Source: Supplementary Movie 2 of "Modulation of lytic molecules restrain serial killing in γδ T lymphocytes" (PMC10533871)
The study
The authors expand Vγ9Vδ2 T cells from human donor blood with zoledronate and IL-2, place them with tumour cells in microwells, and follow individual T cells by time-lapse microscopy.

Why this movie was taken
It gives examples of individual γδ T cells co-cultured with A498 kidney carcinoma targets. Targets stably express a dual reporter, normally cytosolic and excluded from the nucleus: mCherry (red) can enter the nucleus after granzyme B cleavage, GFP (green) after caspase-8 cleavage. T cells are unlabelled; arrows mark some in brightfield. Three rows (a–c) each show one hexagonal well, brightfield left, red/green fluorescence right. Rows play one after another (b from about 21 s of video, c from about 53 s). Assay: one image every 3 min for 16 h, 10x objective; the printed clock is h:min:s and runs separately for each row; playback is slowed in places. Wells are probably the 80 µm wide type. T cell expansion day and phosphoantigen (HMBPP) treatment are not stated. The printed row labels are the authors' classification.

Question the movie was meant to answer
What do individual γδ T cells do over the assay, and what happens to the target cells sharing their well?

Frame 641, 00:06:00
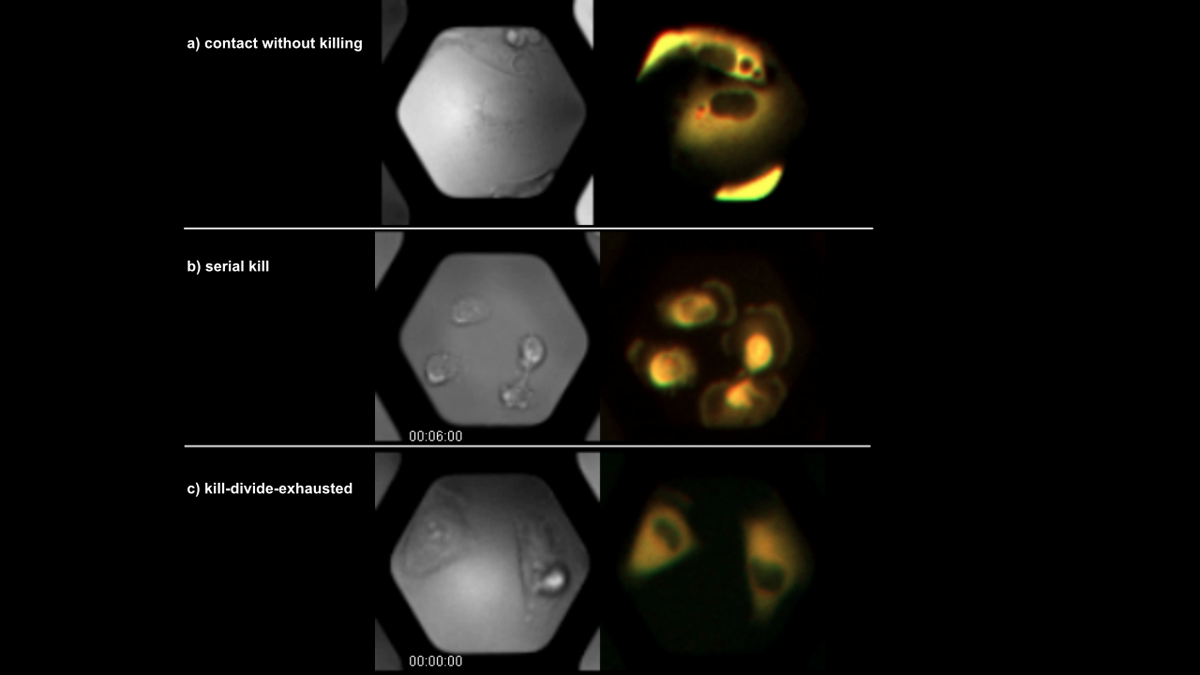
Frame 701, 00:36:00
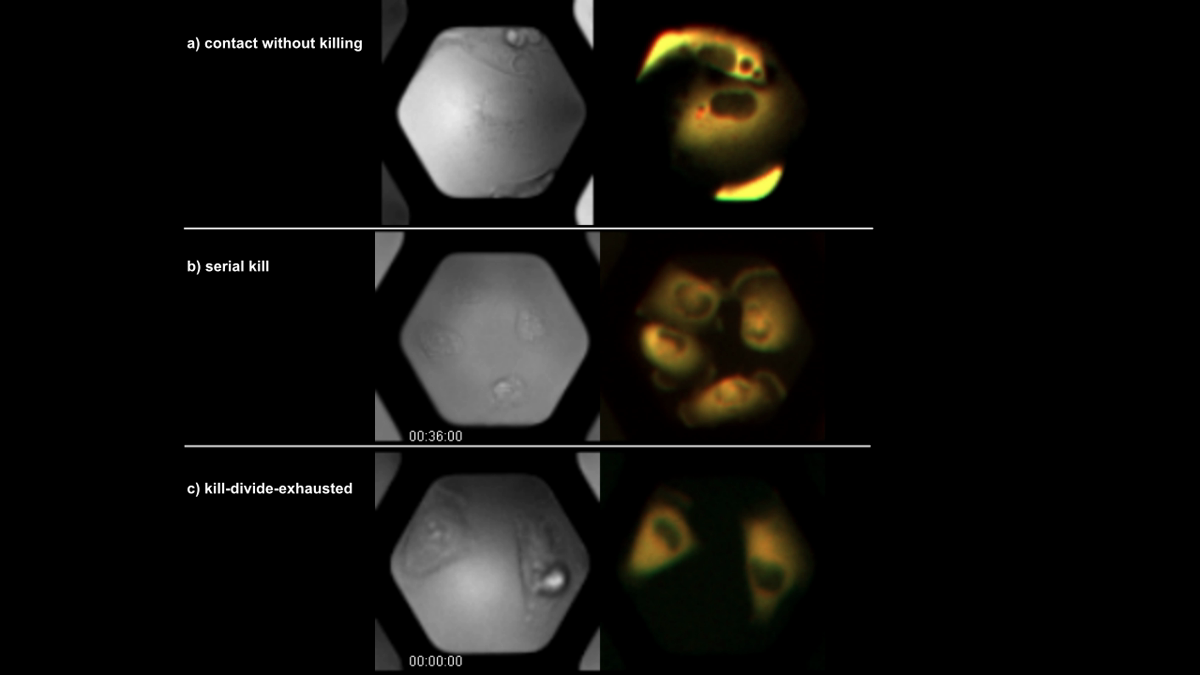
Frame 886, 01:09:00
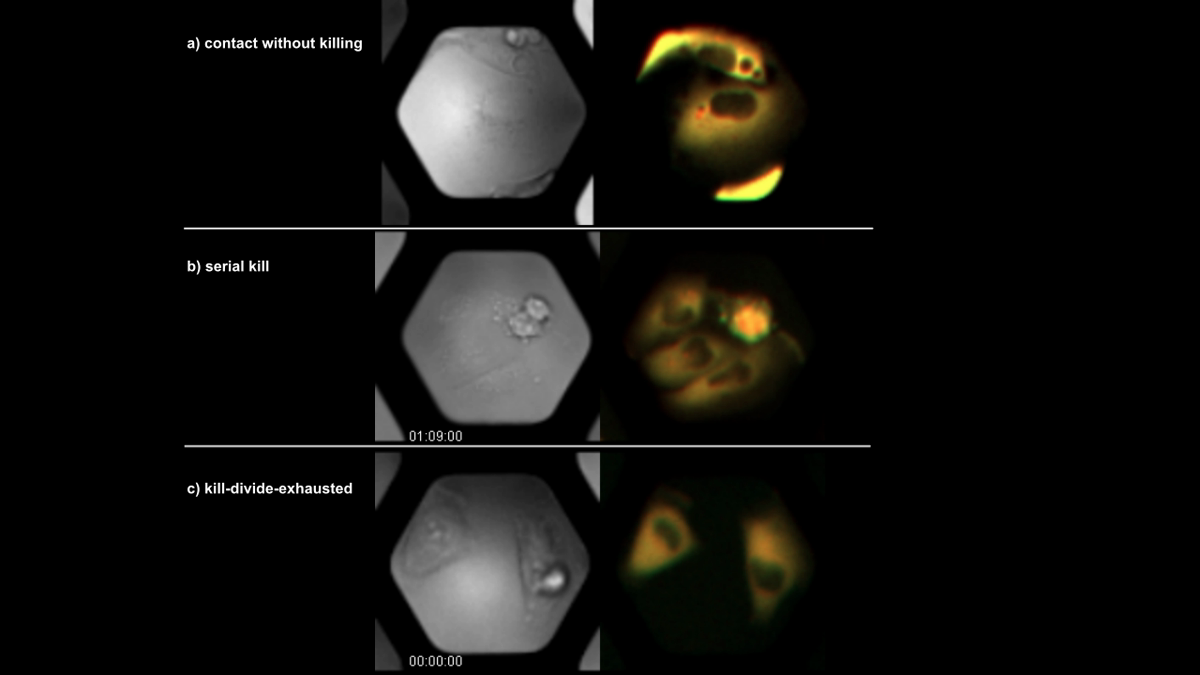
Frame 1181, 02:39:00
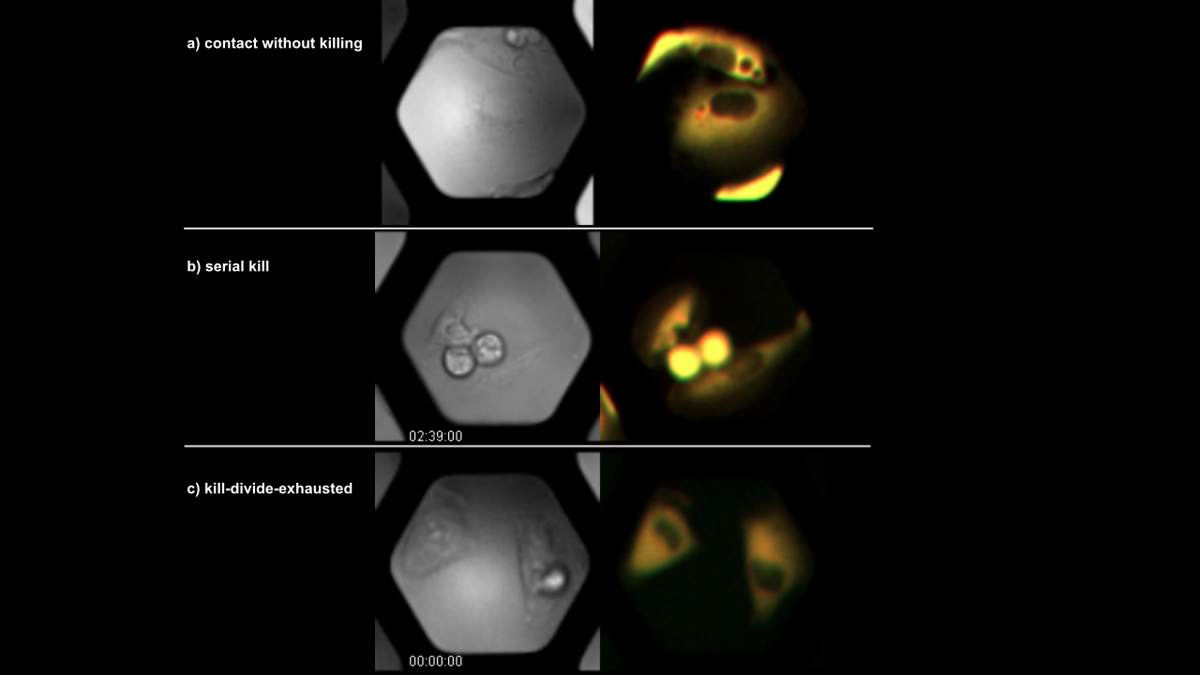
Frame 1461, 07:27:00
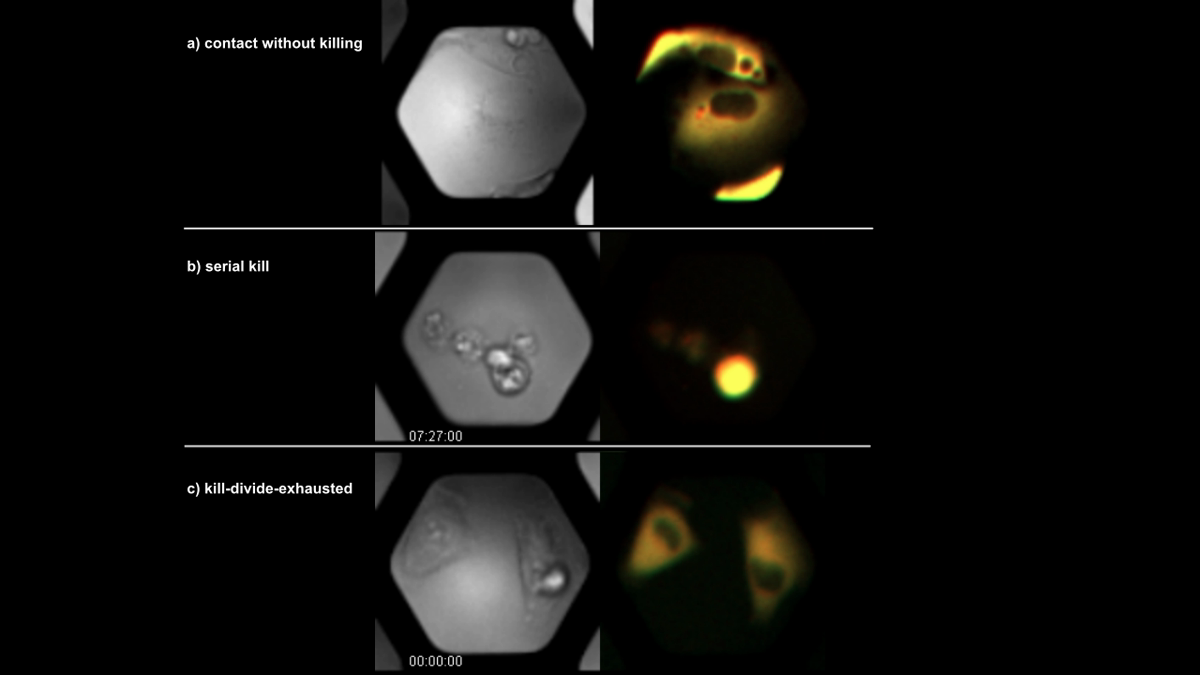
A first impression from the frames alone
Hit-to-collapse delay may lengthen with each successive kill by one lineage. From the captions and the earlier readings, the interval from scored hit to pulled-in or balled-up target is about 3 min for kill 1 (1:06 to 1:09), 6 min for kill 2 (1:54 to 2:00), 9 min for kill 3 (2:36 to 2:45) and 12 min for kill 4 (5:36 to 5:48). Inference: a falling granzyme B/perforin dose per hit would slow caspase activation, so victims could report granule depletion before the T cell stops killing. Limits: sampling is one image per 3 min, endpoints were not defined identically, corpse glare hides kill 2, targets become more spread with time, and c's only observed kill took about 12 min, so the delay is not simply set by kill order.

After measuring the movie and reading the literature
Serial killer's victims do not die progressively slower
In the one well showing four kills in a row by one T cell lineage, a single collapse criterion puts all four deaths within about 3 to 9 minutes of the scored hit, and the fourth victim, said to take 12 minutes, had collapsed within 6, so no steady slowing is seen.

The claim was that successive victims of one γδ T cell lineage collapse after 3, 6, 9 and 12 minutes, as if each hit carried less lytic cargo. One test it needs cannot be run: red reporter entry into the nucleus cannot be timed independently, because corpses beside targets 2 to 4 saturate the red channel. I therefore started each clock at the authors' caption and applied one endpoint.

The first target is captioned at 1:06, blebs into a mass at 1:09 and is compact by 1:15. The second is captioned at 1:54 and collapses at 2:00. The third is captioned at 2:36, spread at 2:39 and round at 2:45. The fourth is captioned at 5:36 and is already a compact ball at 5:42. The images at 2:42 and 5:39 are not among the decoded frames. The 12-minute value that completes the series is therefore wrong. Half of the footprint is lost 3 to 6, 3 to 6, 3 to 9 and 0 to 6 minutes after the caption, in 9 of 9 threshold settings. All four windows overlap.

Some results count against a simple dismissal. The first three kills alone could still rise by one image each. Targets 2 and 4 shrink partly before their captions, so the caption may not mark the true hit. The look-back times differ, and this shrinkage does not follow kill order. The third kill is scored double positive, so it may be another process. Four kills by one lineage cannot prove that no trend exists.

The trend does not repeat in 2 of 2 serial pairs in Movie 7: 3 to 6 then 3 minutes for T cell 8, and 6 to 9 then 6 to 9 for T cells 4 and 10 acting together.

The paper measures this interval, mostly below about 10 minutes for day-4 cells and longer for phosphoantigen-treated day-14 cells, with a wide spread among single events in contact-to-death time. It plots mechanism, not delay, against kill order. Extra perforin gave more kills per killer without changing killing dynamics, which speaks against a simple dose-delay rule. Granule loss in serial killing is known in NK cells.

What is seen is that the claimed lengthening is absent in this lineage. That the delays are ordinary variation is inferred, and lytic dose was never measured. An effect smaller than one imaging interval, or limited to kills 1 to 3, remains open.

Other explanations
1. Falling lytic dose per hit lengthens the delay. Not measured here: neither granules nor dose is imaged. For: the paper argues perforin limits serial killing, and day-14 cells show a longer interval. Against: kill 4 of 4 took <=6 min; 0 of 2 Movie 7 pairs lengthen; added perforin raised kills per killer (Fig. 5e) with no change in killing dynamics (Supp Fig. 5e,f), though that is pooled, not by order. About 4%.
2. Different mechanism for kill 3 (double positive). It could explain a longer kill 3 without kill order; untested, n = 1.
3. Target spread sets collapse time. Target 4 is widely spread yet collapses within 6 min of caption, so it gives no trend here; not testable with n = 4.
4. Granule recovery during the roughly 3 h and the T cell division between kills 3 and 4 reset a real slowing over kills 1-3. Not excluded; would need faster imaging. About 4%.

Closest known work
Nearest, opened: PMC10533871 (the source). Same interval, same cells, perforin as bottleneck; no delay-by-order analysis.
PMC1828617 (opened, passages): NK cells lose perforin and granzyme B during serial killing; no victim collapse time by kill order in the passages read.
PMC6122987 (opened, passages): perforin secreted per NK cell falls on repeated stimulation, attributed to receptor shedding and not to depletion.
PMC6092488 (opened, passages): serpin B9 delays target death with less reporter cleavage, so granzyme B activity bears on time of death; serial-killing timing named as a future use.
PMC8410835 (search listing only): additive sublethal hits. Prager 2019 seen only as a citation.
Left as new: nothing, since the trend is not there.

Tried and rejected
Red/green nuclear maps for an independent hit time: unusable beside corpses because of saturation and a red-above, green-below fringe. Per-cell half-area: targets overlap corpses and neighbours, so the well's summed dim footprint was used. Pre-caption shrinkage as another clock: look-back windows are unequal. First contact to death: the T cell is hidden among corpses from kill 2, so not scored. First clock montage cropped the wrong strip; clocks were read from checks. Held and skipped frames found by frame differences, so ranges are given.

